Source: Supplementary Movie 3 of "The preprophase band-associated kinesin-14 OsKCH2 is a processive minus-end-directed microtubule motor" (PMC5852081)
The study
The authors purify pieces of OsKCH2, a rice (Oryza sativa) kinesin-14 motor protein, from bacteria and test in vitro how they interact with microtubules and actin filaments.

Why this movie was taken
It is a single-molecule assay with purified proteins, not cells. GFP-OsKCH2(289-767) (green) is a truncated motor with the motor domain and two flanking predicted coiled-coils, lacking the N-terminal actin-binding domain and the C terminus. HiLyte 647-labelled microtubules (red) are fixed to the coverslip; they are polarity-marked, with a dim body and a bright plus end. Diluted motor is added with 1 mM ATP and imaged by TIRF microscopy at room temperature. The top panel shows the red channel alone; the bottom panel shows green and red of the same field. The white arrowhead marks the microtubule plus end. One frame per 2 s (200 ms exposure) for 10 min; the printed clock is min:sec. Scale bar 5 µm.

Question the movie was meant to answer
How do individual GFP-labelled motors behave on a single microtubule, and if they move, in which direction and how far?

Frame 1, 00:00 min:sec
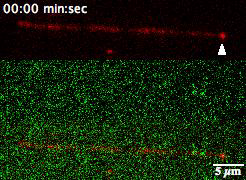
The system is a minimal transport track: one microtubule fixed to glass, purified GFP-OsKCH2(289-767) in solution, and 1 mM ATP as fuel. Kinesin-14s, in other work, carry the motor domain toward the C terminus and are commonly non-processive, minus-end-directed motors (PMC5216134), letting go after about one step, so they need teams or partner proteins to travel far. KCH proteins are plant kinesin-14s with an actin-binding domain and a more central motor domain flanked by coiled-coils. This construct lacks the actin-binding domain, so the assay asks whether the motor and its coiled-coils alone, probably as a dimer, can walk. A processive motor would appear as a GFP spot moving steadily along the lattice; a non-processive one would give brief flashes or diffusive jitter.

At time zero the track is intact, roughly 34 µm long, with its bright plus-end segment at the arrowhead, so minus-end-directed motion would run away from that mark. GFP is mostly a diffuse speckle, consistent with free motor and camera noise at a short exposure. Two GFP-OsKCH2 spots already stand out on the lattice near the plus end, about 3.3 and 4.8 µm from it, so two motors are probably bound there. One frame cannot show whether they move.

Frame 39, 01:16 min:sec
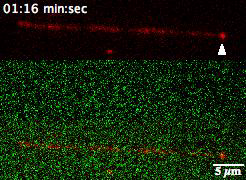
Two GFP-OsKCH2 motors are walking processively toward the minus end, at different speeds. The leading one goes from 4.8 µm from the plus end at 00:00 to about 12.5 µm at 00:38, close to 0.2 µm/s, and is then lost by release or bleaching. The second starts only 1.5 µm behind it but advances at about 0.1 µm/s: 3.3 µm at 00:00, 6 µm at 00:30, 9.2 µm at 01:00 and about 10.6 µm by 01:16, dim in single frames but on one continuous line. Flashing or diffusion would not produce such straight, same-direction paths. They imply that each probable dimer takes many steps per encounter, one head holding the microtubule while the other exchanges nucleotide, without the actin-binding domain. The two paces on one lattice point to differences between motors, not between tracks.

A third, fainter motor appears in the minus-end half at 01:04, about 27 µm out, and reaches about 29 µm by 01:16, again toward the minus end. A GFP spot about 1.4 µm beside the track stays fixed, probably motor stuck to glass, so the field itself is not drifting. The microtubule stays unchanged.

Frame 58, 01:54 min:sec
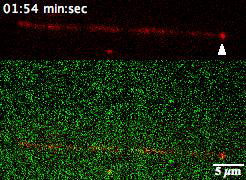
The slower GFP-OsKCH2 motor from the plus-end region keeps walking toward the minus end. It moves from about 10.6 µm from the plus end at 01:16 to 11.6 µm at 01:24, 13 µm at 01:36, 13.5 µm at 01:42, 14.4 µm at 01:48 and 14.9 µm at 01:54, holding the 0.1 µm/s of its first minute. The mid-lattice signal is therefore the same motor, not a new landing: it has covered about 11.6 µm in under two minutes without letting go. At the roughly 8 nm tubulin spacing along the lattice, that would be well over a thousand steps, the signature of processivity. It is now nearing a poorly labelled stretch of the microtubule.

The fainter motor in the minus-end half slows near 30 µm and fades by about 01:38, short of the tip.

Two GFP signals do not travel. One sits on the short labelled particle beside the track; if that is a microtubule fragment, motors may be bound there with little track to walk on, though sticking or aggregation is possible. The other, about 1.4 µm beside the track, has stayed at one place since the start and is probably motor stuck to glass.

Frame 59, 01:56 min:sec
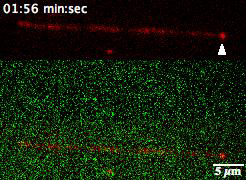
The long GFP-OsKCH2 walk has probably ended. The motor was on the lattice 14.9 µm from the plus end at 01:54, and 2 s later no signal stands out there. At its 0.1 µm/s it should have moved only about 0.2 µm, so stepping away cannot explain the loss; release or bleaching can, and blinking cannot be excluded from one frame. It disappears just before the poorly labelled stretch of microtubule, where a lattice fault might make a motor let go, but that is a guess.

No new binding can be established at this moment. GFP on the short labelled particle and on the glass beside the track flickers at the noise level in single short exposures, so a weak spot in one frame does not show that motor has left. The microtubule is unchanged, so the track remains available for new landings.

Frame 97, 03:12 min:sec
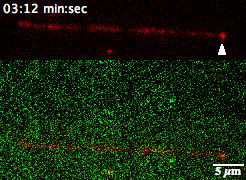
A new GFP-OsKCH2 motor lands mid-lattice and makes a clear walk toward the minus end. It appears at about 10.6 µm from the plus end at 01:58, then lies at 11.4 µm at 02:10, 12.4 µm at 02:22, 13.5 µm at 02:34 and about 15 µm at 02:46–02:52, and is last seen at 15.5 µm at 03:00. That is roughly 5 µm in a minute, about 0.09 µm/s, close to the slower of the first two motors. Because it started well away from the plus end, motors evidently can begin stepping wherever they land. Like the previous motor, it is lost close to the poorly labelled stretch; release there or bleaching would look the same.

A different motor binds about 10.5 µm from the plus end at 02:46, stays for roughly 10 s without measurable travel, and leaves. It is separate from the walker, which is visible 4–5 µm ahead at the same time, so nothing here reversed toward the plus end. Brief, non-productive binding therefore occurs beside long runs.

The GFP spot about 1.4 µm beside the track stays fixed throughout, fitting motor stuck to glass.

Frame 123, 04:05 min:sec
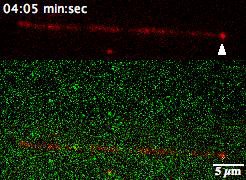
GFP-OsKCH2 motors land at several sites, some briefly and one on a faint run. At 03:34–03:38 a clear motor moves from about 8.3 to 9.1 µm from the plus end, roughly 0.2 µm/s toward the minus end, then is lost within seconds. From about 03:38 a fainter motor can be followed from 13.9 µm through 15 µm at 03:50 to 16.8 µm at 04:05, about 0.1 µm/s. It crosses the poorly labelled stretch still moving, so that stretch is not an absolute barrier. Another binds about 24 µm out at 04:02–04:05, too recently to show where it is going.

The three occupy well-separated places at overlapping or neighbouring times, so they are different motors, not one seen at intervals. The short visits show that some motors let go or bleach almost at once, while others persist.

Off the track, motor remains at the fixed glass site and on the short labelled particle, with no travel. The microtubule is unchanged.

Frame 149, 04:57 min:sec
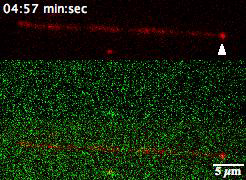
A GFP-OsKCH2 motor lands about 10.7 µm from the plus end at 04:08 and walks steadily toward the minus end. It is dim at first but stays on one line: 13.2 µm at 04:26, 14.7 µm at 04:38, 15.8 µm at 04:50 and 16.5 µm at 04:57, about 0.12 µm/s. It is now in the poorly labelled stretch and still bound. Nearly 6 µm in 49 s without a reversal fits stepping, not diffusion.

The fainter motor ahead of it passes 17.5 µm at about 04:12 and then becomes too weak to follow. The motor near 24 µm is gone within a few seconds of 04:05, with no path leading from it. GFP at the minus-end tip at 04:49 lasts about one frame, so it is a brief touch or noise, not an arrival.

The GFP spot that had stayed fixed beside the track since the start disappears abruptly after about 04:18. Bleaching or release would both explain that. GFP on the short labelled particle persists without travel.

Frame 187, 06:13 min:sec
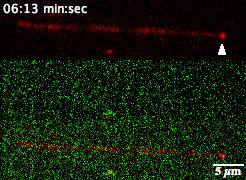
The GFP-OsKCH2 motor that landed at 04:08 keeps walking toward the minus end. It lies about 16.5 µm from the plus end at 04:57, 17.3 µm at 05:09, 19 µm at 05:23, about 20.3 µm at 05:35, 22 µm at 05:47 and 24.3 µm at 06:13, averaging about 0.1 µm/s. Any pause, near 05:47–05:51, is short, so the walk does not stall. In this interval it has left one poorly labelled stretch and passed a second, near 23 µm, so missing dye there probably does not mean missing track.

The motor has now covered almost 14 µm in just over two minutes, with its signal falling to the noise in many single frames but returning on the same line. Low photon counts, not detachment, explain those gaps. Such a run from a construct without the actin-binding domain is strong evidence that the motor and its flanking coiled-coils are enough for processivity.

Motor on the short labelled particle persists without travelling, and the minus end carries no clear motor yet.

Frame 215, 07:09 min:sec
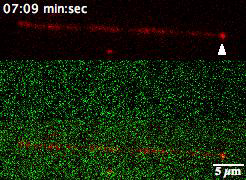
The same GFP-OsKCH2 motor walks through the minus-end half of the microtubule. Its dim signal lies about 24.4 µm from the plus end at 06:13, 25.6 µm at 06:21, 26.6 µm at 06:33, 28.5 µm at 06:51, 30.2 µm at 07:03 and 31.4 µm at 07:09. That is 7 µm at about 0.12 µm/s, slightly faster than the stretch before. The run since 04:08 has now reached about 21 µm in three minutes, the longest so far, and only about 2 µm of track remains.

No other clear motor shares the lattice in this interval. With so little motor in solution, landings are probably rare, although dim or bleached motors could pass unseen. Brief GFP spots beside the track have no successors and fit motor touching glass or noise.

GFP on the short labelled particle flickers frame to frame by no more than the background does, so it reports stable, non-travelling motor and not visible exchange. The microtubule remains intact.

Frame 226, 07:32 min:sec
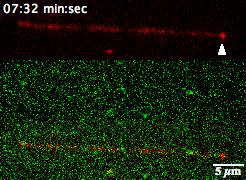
The long-distance GFP-OsKCH2 motor reaches the minus end while a new motor starts near the plus end. The first moves from 31.4 µm from the plus end at 07:09 to 33.1 µm at 07:21, and GFP remains at or beside the tip, about 33 µm out, through 07:29–07:32. It has therefore run about 22.5 µm, from mid-lattice to the end of its track, in a little over three minutes. It does not fall off at once on arrival.

The second motor appears about 4 µm from the plus end by 07:11–07:13 and hardly advances until 07:23. It is distinct at about 5.2 µm at 07:32, so it has begun to move toward the minus end, perhaps after a pause on landing. Nearly 30 µm of track lies ahead of it.

A third GFP signal at 07:32, about 16.5 µm out, appears too suddenly to be either motor displaced. It is probably a brief independent binder. GFP on the short labelled particle persists without travelling.

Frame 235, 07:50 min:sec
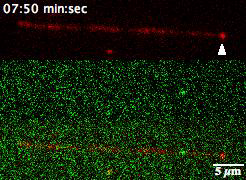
The GFP-OsKCH2 motor that landed near the plus end is walking slowly toward the minus end. Its signal moves from about 5.2 µm from the plus end at 07:32 to 6 µm at 07:44 and 6.4 µm at 07:50, roughly 0.065 µm/s, on a nearly continuous line. Its position near 4 µm at 07:11–07:23 leads into the same line, so this is one motor, not a series of landings. Its pace is about a third of the fastest motor's and just over half that of the motor that crossed the track before it. Motors may differ in activity, or this one may take many short pauses too brief to resolve.

At the other end, the motor that arrived at about 07:21 is still on the minus-end tip, near 33.5 µm. It has stopped advancing, as it must where the track runs out, yet it stays bound for about half a minute. So the head-lattice grip survives the loss of a forward binding site. A replacement motor landing at the tip would look similar, but none is needed to explain the signal.

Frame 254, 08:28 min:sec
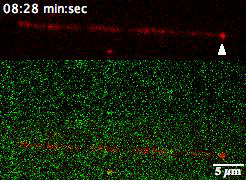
Two GFP-OsKCH2 motors walk toward the minus end at different speeds. The motor from the plus-end region advances from 6.4 µm from the plus end at 07:50 to 8.2 µm at 08:12, then hardly moves up to 08:28, when it lies at about 8.4 µm. This is probably a pause, since it resumes the same place after briefly dimming at 08:20. A second motor lands near 19 µm at about 08:03 and runs to 20.4 µm at 08:11 and 21.8 µm at 08:21, about 0.15 µm/s, before it is lost. The contrast in speed on one microtubule, at the same moment and ATP level, puts the difference in the motors or their local state, not in the fuel.

A third motor binds about 16.5 µm out at 08:11–08:17 without clear travel. It is where a brief binder was seen at 07:32, in the poorly labelled stretch; a preferred binding site there is only a guess.

The motor at the minus-end tip disappears at about 07:57, some 35 s after it arrived. Release or bleaching could explain that.

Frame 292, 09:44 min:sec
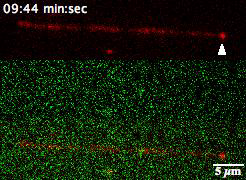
Two GFP-OsKCH2 motors now walk one behind the other toward the minus end. The leader, the motor from the plus-end region, ends its pause after about 08:30 and moves from 8.5 µm from the plus end to 10.4 µm at 08:48–08:54 and 12 µm at 09:14–09:20. A second motor becomes visible behind it at 08:41, near 8.2 µm, and follows through 8.9 µm at 08:54 and 9.6 µm at 09:06 to 10.9 µm at 09:25. Both average about 0.06 µm/s, with short pauses. Where the second came from is not clear: it may have landed beside the paused leader.

The gap between them is about 1.5–2 µm until 09:20, when the leader pauses or dims. By 09:30–09:36 the two signals lie within about 0.7 µm, and by 09:44 they are hard to separate near 13.2 µm, so the follower has probably caught up. Motors can evidently share one lattice without knocking each other off, though they may run on different protofilaments.

The leader has travelled about 9 µm since 07:11 without letting go. The microtubule is unchanged, and no motor sits at its minus end.

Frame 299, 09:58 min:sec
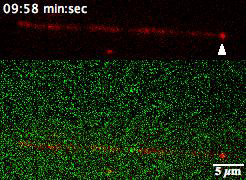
The GFP-OsKCH2 signal keeps advancing toward the minus end, and it is probably two motors travelling close together. It lies about 13.2 µm from the plus end at 09:44, 14 µm at 09:48 and 14.5 µm at 09:54; by 09:58 one part is at 15 µm and a fainter part at 14 µm. The signal is broader than the single walkers seen earlier, which fits the leader and the follower that caught it up, now less than about 1 µm apart. The pair moves at roughly 0.09 µm/s. The changing brightness, strongest around 09:48, then partly reflects how far the two overlap, along with low photon counts.

The leader, first seen near 4 µm at 07:11, has covered about 11 µm in nearly three minutes, averaging near 0.065 µm/s. That supports processive, minus-end-directed stepping without the actin-binding domain. This movie cannot show whether each spot is one dimer or a small cluster. The pair is approaching the poorly labelled stretch still bound, so the full run lengths remain unknown.

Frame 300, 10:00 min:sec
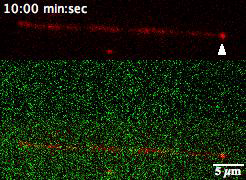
The paired GFP-OsKCH2 motors are dim in this last frame but probably still bound. At 09:58 their signals lay about 15 and 14 µm from the plus end; at 10:00 faint traces remain near 15.2 and 14.2 µm, where motors walking at the recent 0.1 µm/s should be. Each is close to the noise in one short exposure, so the step itself cannot be measured, and release or bleaching of either motor cannot be excluded. Earlier walkers faded in single frames and returned on the same line, so a dim frame alone does not mark the end of a run.

The movie therefore closes with the walks unfinished, just short of the poorly labelled stretch. A brief GFP spot about 2 µm beside the track near the plus end is probably free motor touching glass, or noise. The microtubule is intact and no motor sits at its minus end now. The case for minus-end-directed processivity rests on the series of ordered, same-direction walks, not on this frame.

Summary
A microtubule fixed to glass serves as the track, ATP as the fuel, and GFP-OsKCH2(289-767) binds from solution. The motor probably works as a dimer: one head can hold the lattice while the other exchanges nucleotide, giving many steps per encounter. Every walk that can be followed heads away from the marked plus end. Two motors start together near the plus end: one covers about 8 µm by 00:38 at 0.2 µm/s, the other 11.6 µm by 01:54 at 0.1 µm/s. A third walks from 10.6 to 15.5 µm between 01:58 and 03:00. The longest run starts 10.7 µm out at 04:08, reaches the minus end by about 07:21 at 0.11–0.12 µm/s, and the motor stays on the tip for about 35 s. A slow motor (0.065 µm/s) leaves the plus-end region at 07:11; a follower appears behind it at 08:41 and catches up by about 09:40. Both are probably still bound, near 14–15 µm, at 10:00. Shorter or fainter runs (01:04, 03:38, 08:03) go the same way, and a few motors bind for seconds without clear travel. The microtubule stays intact.

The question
Individual GFP-OsKCH2 motors move processively toward the minus end, so the motor domain and flanking coiled-coils suffice without the actin-binding domain. The evidence is straight, continuous paths on the microtubule, all in one direction, with none on the glass beside it. Speeds run from about 0.06 to 0.2 µm/s. The clearest runs reach about 5 to 22.5 µm over 40 s to more than three minutes; the longest ended only where the track did, and others were cut off by the start or end of recording or by possible bleaching, so these are lower limits. In the paper's one-minute movie of a shorter construct, 289-720, motors only flash or linger without directed runs, so residues after 720 appear to be needed. Rice OsKCH1 is also reported as non-processive (PMC7921805). The movie cannot show whether a spot is one dimer or a cluster.

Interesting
Motor speed differs about threefold between motors, sometimes on the same microtubule at the same moment (00:00–00:38, 08:03–08:21). ATP and track are then shared, so the motors probably differ in activity or oligomeric state, or pause to different extents; a pause is visible at 08:12–08:28. I am confident of the difference, not its cause; speeds sorted by GFP bleaching steps would test this.

The motor that reached the minus end held on for about 35 s. Keeping hold of the end could let a kinesin-14 retain cargo there, but this is one arrival and its loss could be bleaching. Confidence is low to moderate; end-dwell times over many arrivals, corrected for bleaching, would help.

Two walks were lost just before a poorly labelled stretch about 16 µm out (01:54, 03:00), where motors also bound briefly (07:32, 08:11–08:17), yet others walked through it. A lattice fault that sometimes stops motors is a guess from few events. Mapping run ends on many microtubules against lattice defects would test it.

